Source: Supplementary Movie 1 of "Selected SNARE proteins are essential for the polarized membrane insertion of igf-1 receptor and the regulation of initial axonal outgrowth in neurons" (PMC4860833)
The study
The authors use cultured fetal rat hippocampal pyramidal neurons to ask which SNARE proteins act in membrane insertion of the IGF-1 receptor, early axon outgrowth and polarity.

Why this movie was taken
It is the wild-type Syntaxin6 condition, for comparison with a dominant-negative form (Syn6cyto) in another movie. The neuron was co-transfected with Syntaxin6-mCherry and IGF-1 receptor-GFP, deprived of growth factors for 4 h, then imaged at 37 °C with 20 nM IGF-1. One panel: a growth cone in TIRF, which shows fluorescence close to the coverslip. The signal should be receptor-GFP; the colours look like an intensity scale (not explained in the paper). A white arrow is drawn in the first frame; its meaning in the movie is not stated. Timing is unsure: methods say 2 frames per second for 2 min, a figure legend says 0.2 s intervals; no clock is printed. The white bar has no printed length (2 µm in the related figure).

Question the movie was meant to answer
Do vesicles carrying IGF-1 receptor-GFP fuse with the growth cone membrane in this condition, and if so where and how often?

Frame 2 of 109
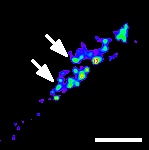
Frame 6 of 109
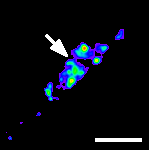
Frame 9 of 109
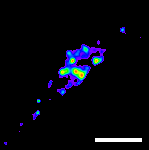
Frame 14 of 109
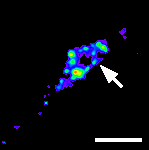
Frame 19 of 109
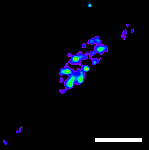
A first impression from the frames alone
One distal-edge site lights repeatedly over more than 70 frames, far beyond its single marked event. Compact receptor-GFP is seen at almost the same place in frames 2, 4, 6, 9, 10, 16, 38, 44, 53, 56 and 74, with the strongest flares at 2 and 16, and only a trace by 75-76. Only the frame 16 flare is marked. The earlier recurrence list does not include the full history of this place. Inference: a long-lived docking or exocytic site, a tethered carrier bobbing in the evanescent field, or a stable adhesion where the membrane stays close to the glass. If each return is a new vesicle, delivery is spatially focused within the growth cone.

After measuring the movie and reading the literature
A flickering receptor spot, not a proven hotspot
A receptor spot at one edge of a single nerve growth cone brightens repeatedly in the same place, more often than chance only in the first ten seconds, and the movie cannot tell a lasting flickering cluster from repeated deliveries.

What cannot be tested comes first: the movie has no fusion-reporting tag, no raw counts and no adhesion, exocyst or Syntaxin image, so it cannot say why this place brightens.

The first reader is right that one place near the lower distal edge of this growth cone shows compact receptor-GFP again and again. In rank intensity, the site reaches the top of the scale at frames 2 and 16, is lit in 18 of the first 20 frames, is weak to frame 56, nearly dark from 57 to 72, and flares at 73-74 and 88. Its position is constant to about half a pixel and it does not follow the rest of the cell. Frame 38 is only a trace.

The full-length claim must be narrowed. Figure 6 panels match movie frames 24-31 at 0.5 s steps, so the first 20 frames last about 10 s. There a spot is detected 14 times against 4.4-4.7 at random, among the highest in the footprint. In frames 21-109 it is detected 10 times: equal to a null using only lit pixels (10.4), below one that always allows the site (22.1). Nine other places recur more over the whole movie. In the single cell with dominant-negative Syntaxin6, 4 of 5 tested places are occupied in 60-79 of 109 frames. Fixed places are therefore seen in both cells, including the condition with a third of the reported fusion rate; two cells cannot settle whether they relate to fusion.

The best account is one lasting receptor-bearing structure that dims and flickers through a display cutoff, at about 60%. Evidence against it is real. The site's flicker is third of 11 places early and highest late, and larger than at the five Syn6cyto places, though display scaling may differ. Flares show no outward spread, but injected fusion events would have been found in only 4-19% of trials outside diffusion values near 0.01-0.02 square micrometres per second. New arrivals (15%) and a docked carrier lost at the marked flare (12%) remain open. The second fits means of 70, 99 and 20 before, during and after that flare, but the step is not significant and an equal flare at frame 2 changed nothing.

The paper marks this place once in its movie and reports only rates. Same-place repeat exocytosis of receptors in neurons was already shown with a fusion-reporting tag and a random-placement test (PMC4217495). What is left is one fixed, flickering IGF-1 receptor place in one young growth cone: real, but minor.

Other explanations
1. Repeated arrival and fusion of new vesicles at one docking site: about 15%. For: early excess, large flares after dark gaps (73-74), high flicker, and the authors mark 1 of the flares (frames 14-18). Against: no outward spread seen (frame 16 core 88, 239, 161, 97; 4-7 px ring 16, 16, 9, 8), but this test is weak. With injected fusion events it found 78% at a diffusion of 0.02, 62% at 0.01, and only 4-19% at 0.005, 0.05 or 0.1 square micrometres per s, assuming a 2 micrometre bar. Late recurrence not above random.
2. One docked carrier that varies for about 7 s, then is lost at the marked flare: about 12%. For: means 69.8, 99.2, 19.7 in frames 1-14, 15-18, 19-30. Against: the best breakpoint after scaling to the footprint is at frame 100, p=0.28; an equal flare at frame 2 left the spot in place.
3. Reopening of a retained vesicle (kiss-and-run): about 8%. Fits same-place recurrence; tag and frame rate cannot show it.
4. Focus, whole-frame flicker, camera background or repeated frames: about 3%. No correlation, 4 outside spots, no identical successive frames.
The remainder is unassigned.

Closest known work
PMC4217495 (opened), nearest: TIRF of receptors in neurons; some persistent exocytic events are followed by a second at the same place, above a random-placement model, called a hot spot and explained by pore reopening. Same: same-place recurrence tested against random placement. Differs: neurons over 10 days old, transferrin receptor, 10 Hz, a tag that reports fusion. Left as new here: only that IGF-1 receptor-GFP in one young growth cone shows a fixed, flickering place; fusion is not shown.
PMC6605799 (opened): secretion hotspots beside focal adhesions in HeLa cells, with an adhesion marker and synchronised cargo.
PMC3337222 (opened in part): asks whether endocytic hot spots in growth cones recur; concerns retrieval, not delivery.
PMC11617994 and PMC3817099 (abstract openings only): Exo70 and TC10 in growth cones or neurite outgrowth.

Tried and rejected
- Special recurrence over the full movie: narrowed. The excess is confined to frames 1-20; 9 other places recur more overall.
- 'Below random' late recurrence: withdrawn as a firm claim; the lit-only null gives equality.
- Plain counting noise as the full cause: not established. The site's variance/mean is at the high end.
- No spread as proof against fusion: withdrawn; the injection control shows low power outside a narrow range. Over 72 bright spots the median core goes 91.5, 208.5, 105.5, 71.5 and the ring 23.5, 27, 25, 19.
- Focus or global flicker: no correlation.
- Step loss after frame 16: visible, not significant.
- Resampling grid: no clear short period, but movie pixels may not equal camera pixels.
- The first intensity inversion mis-ordered black; discarded and redone in a check.

